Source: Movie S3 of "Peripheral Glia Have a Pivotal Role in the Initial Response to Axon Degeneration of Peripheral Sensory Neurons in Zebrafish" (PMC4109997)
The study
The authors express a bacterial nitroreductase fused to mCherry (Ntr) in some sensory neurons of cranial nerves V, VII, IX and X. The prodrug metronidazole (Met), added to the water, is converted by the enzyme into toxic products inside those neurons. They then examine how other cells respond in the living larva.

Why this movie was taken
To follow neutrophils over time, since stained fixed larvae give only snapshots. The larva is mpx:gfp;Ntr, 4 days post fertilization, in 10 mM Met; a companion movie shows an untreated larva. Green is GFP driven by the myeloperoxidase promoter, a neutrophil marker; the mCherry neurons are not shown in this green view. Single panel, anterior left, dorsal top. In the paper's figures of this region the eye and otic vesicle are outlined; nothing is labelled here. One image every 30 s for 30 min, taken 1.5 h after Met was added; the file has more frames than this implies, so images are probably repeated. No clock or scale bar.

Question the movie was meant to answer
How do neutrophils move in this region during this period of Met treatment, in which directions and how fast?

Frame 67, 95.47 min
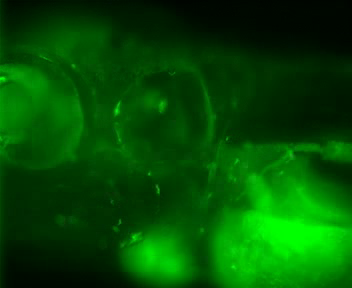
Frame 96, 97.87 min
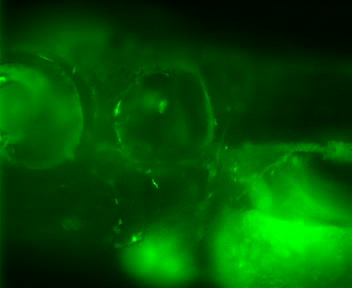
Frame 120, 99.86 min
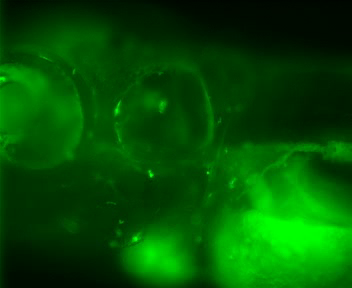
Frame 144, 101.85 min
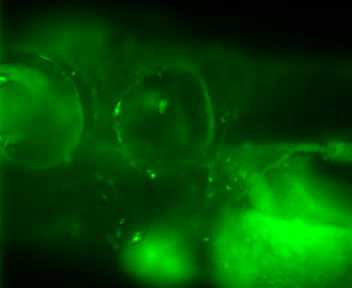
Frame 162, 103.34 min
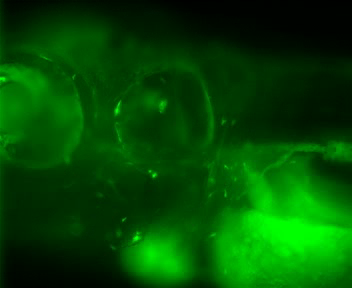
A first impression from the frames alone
Several neutrophils use a similar ventral route behind the ear, one after another. Seen: several cells step ventrally in the same corridor at different times, and one long-tracked cell comes about two thirds of an otic vesicle length. Neighbours stay still or go dorsally at the same time, so tissue drift does not explain it. Established: vagal sensory ganglia and the posterior branchial nerves lie in this general area, as do vessels and the head kidney. Inference: a physical track, a nerve, or traffic out of a blood-forming site could bias headings. The earlier summary reports ventral movement in the untreated larva too, which favours normal anatomy over Met.

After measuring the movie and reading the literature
More neutrophils behind the ear move downward
In one drug-treated fish larva, 7 of the 10 clearly moving neutrophils behind the ear travelled downward towards the yolk and 3 travelled up, but the downward ones did not share a path more than chance would give, and one untreated larva leaned the same way, so nothing here points to the damaged nerve.

The test that the shared route needs came out negative: the descending cells do not reuse each other's paths more than randomly shifted paths would (0.42 of points; p=0.23-0.34). The test that its cause needs, imaging nerve, vessel and kidney markers together with the neutrophils in several larvae, cannot be run on these movies.

What remains is a local downward lean. The file repeats each image six times, giving 61 real images. Between the posterior ear margin and the anterior yolk edge, 7 of 10 moving cells ended lower and 3 higher, p=0.17. One, B, descends 64 px in 17 minutes, about two thirds of an ear length, as the first reader said, though it is dim at the start. An unselected automatic count of tracklets gives the same 7 to 3 above 10 px; with a looser 5 px limit it is 10-12 to 3-4, p=0.04-0.06. Counting single steps, 88 go down and 38 up, and cell B is not the only reason (70 to 39 without it), but steps of one cell are not independent, and the lean is stronger in the first half than the second. Just under the ear the same measurement leans the other way, not significantly, and drift is under 0.6 px, so whole-tissue movement is not the cause.

The paths form a band about a third of an ear length wide, with two-way traffic. One pair of cells does cross the same point within a pixel, 17 minutes apart. Overlap is above chance only when up-going tracks are included.

The untreated larva leans the same way: 2 of 7 tracked cells descend and none ascends by more than 10 px, but its automatic counts are significant at only some thresholds. With one larva per condition this argues against a Met effect without settling it. The paper reports cells moving towards, away from and staying near the ganglia in both conditions, with changed speed but not direction; Figure S3 plots no headings.

The cause is untested. The vagal root and ganglion lie in the same area, but by eye the upper tracks run behind the root. Vessel outer surfaces are known neutrophil routes in larvae (PMC7604347), making local anatomy the ordinary explanation, with chance a serious rival. This is a modest, unreported local bias in one treated larva, not a demonstrated route.

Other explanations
1. Random motility that happened to be ventral in a few cells: about 0.33. Cell-level p=0.17 and descender overlap at chance fit it; the regional contrast and the lean in S2 argue mildly against.
2. Travel along the vagal root/ganglion: about 0.09. The paper's images put the root against the posterior otic edge, sloping to gX at the posteroventral corner, so the area overlaps. By eye A and B run about 15-25 px behind the otic edge where the root hugs it, and C and KD continue below the ganglion level. Different larvae, no registration: cannot be tested here.
3. Met-induced attraction to dying neurons: about 0.03. A similar lean without Met; the paper reports no significant directional change and no accumulation.
Untested and nested in the anatomical reading: exit from the head kidney (no marker; F starts at the otic wall, others come into focus); reuse of a path opened by an earlier cell (one A-F pair only; overlap of descenders at chance).
Drift, repeated frames and tracking artefact are rejected for the motion itself, though link identity at K/D/J is ambiguous.

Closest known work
Nearest: PMC7604347 (opened at relevant passages): larval zebrafish neutrophils and macrophages crawl on the outer surface of vessels as 'migration highways', mainly the cardinal vein in uninjured and tail-cut larvae, and via the perinephric region to an injured heart. Same: anatomically biased neutrophil routes. Differs: trunk, vessels labelled, wounds; no region behind the ear. Left as new here: only a local downward lean behind the ear (7 of 10 cells, one treated larva; 2 v 0 in one untreated), not a demonstrated route.
PMC4109997 (source, opened): same cells and region, mixed directions, no regional heading data. PMC12889812 (opened at passages): neutrophils dilate paths between epidermal cells; pioneers and less confined followers in vitro. PMC12140350 (opened at passages): confinement in vitro, skin deformation in vivo. PMC10427629 (opened at passages): steady-state motility of rostral v caudal neutrophils. Nine searches of titles and abstracts found nothing on neutrophils following the vagal nerve; that is not proof of absence.

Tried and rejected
Drift and repeated frames: too small, or removed. First automatic long tracks joined static spots and lost moving cells; replaced by hand-seeded tracks plus an unselected check on background-subtracted tracklets, which gave the same 7 v 3. K and D counted separately: merged. Overlap p of 0.0: shrinks with sideways-only shifts and vanishes for descenders. One cell driving the bias: without B, steps are still 70 v 39. Dim oblique line behind the ear as the track: H and I lie on its lower part, one going down and one up; A, B, C lie off it. Nerve overlay from S1/S4: different larvae, only by eye. Tests that cannot be run: co-imaging with nerve, vessel or kidney markers; several larvae; Ntr-negative Met larvae; depth.

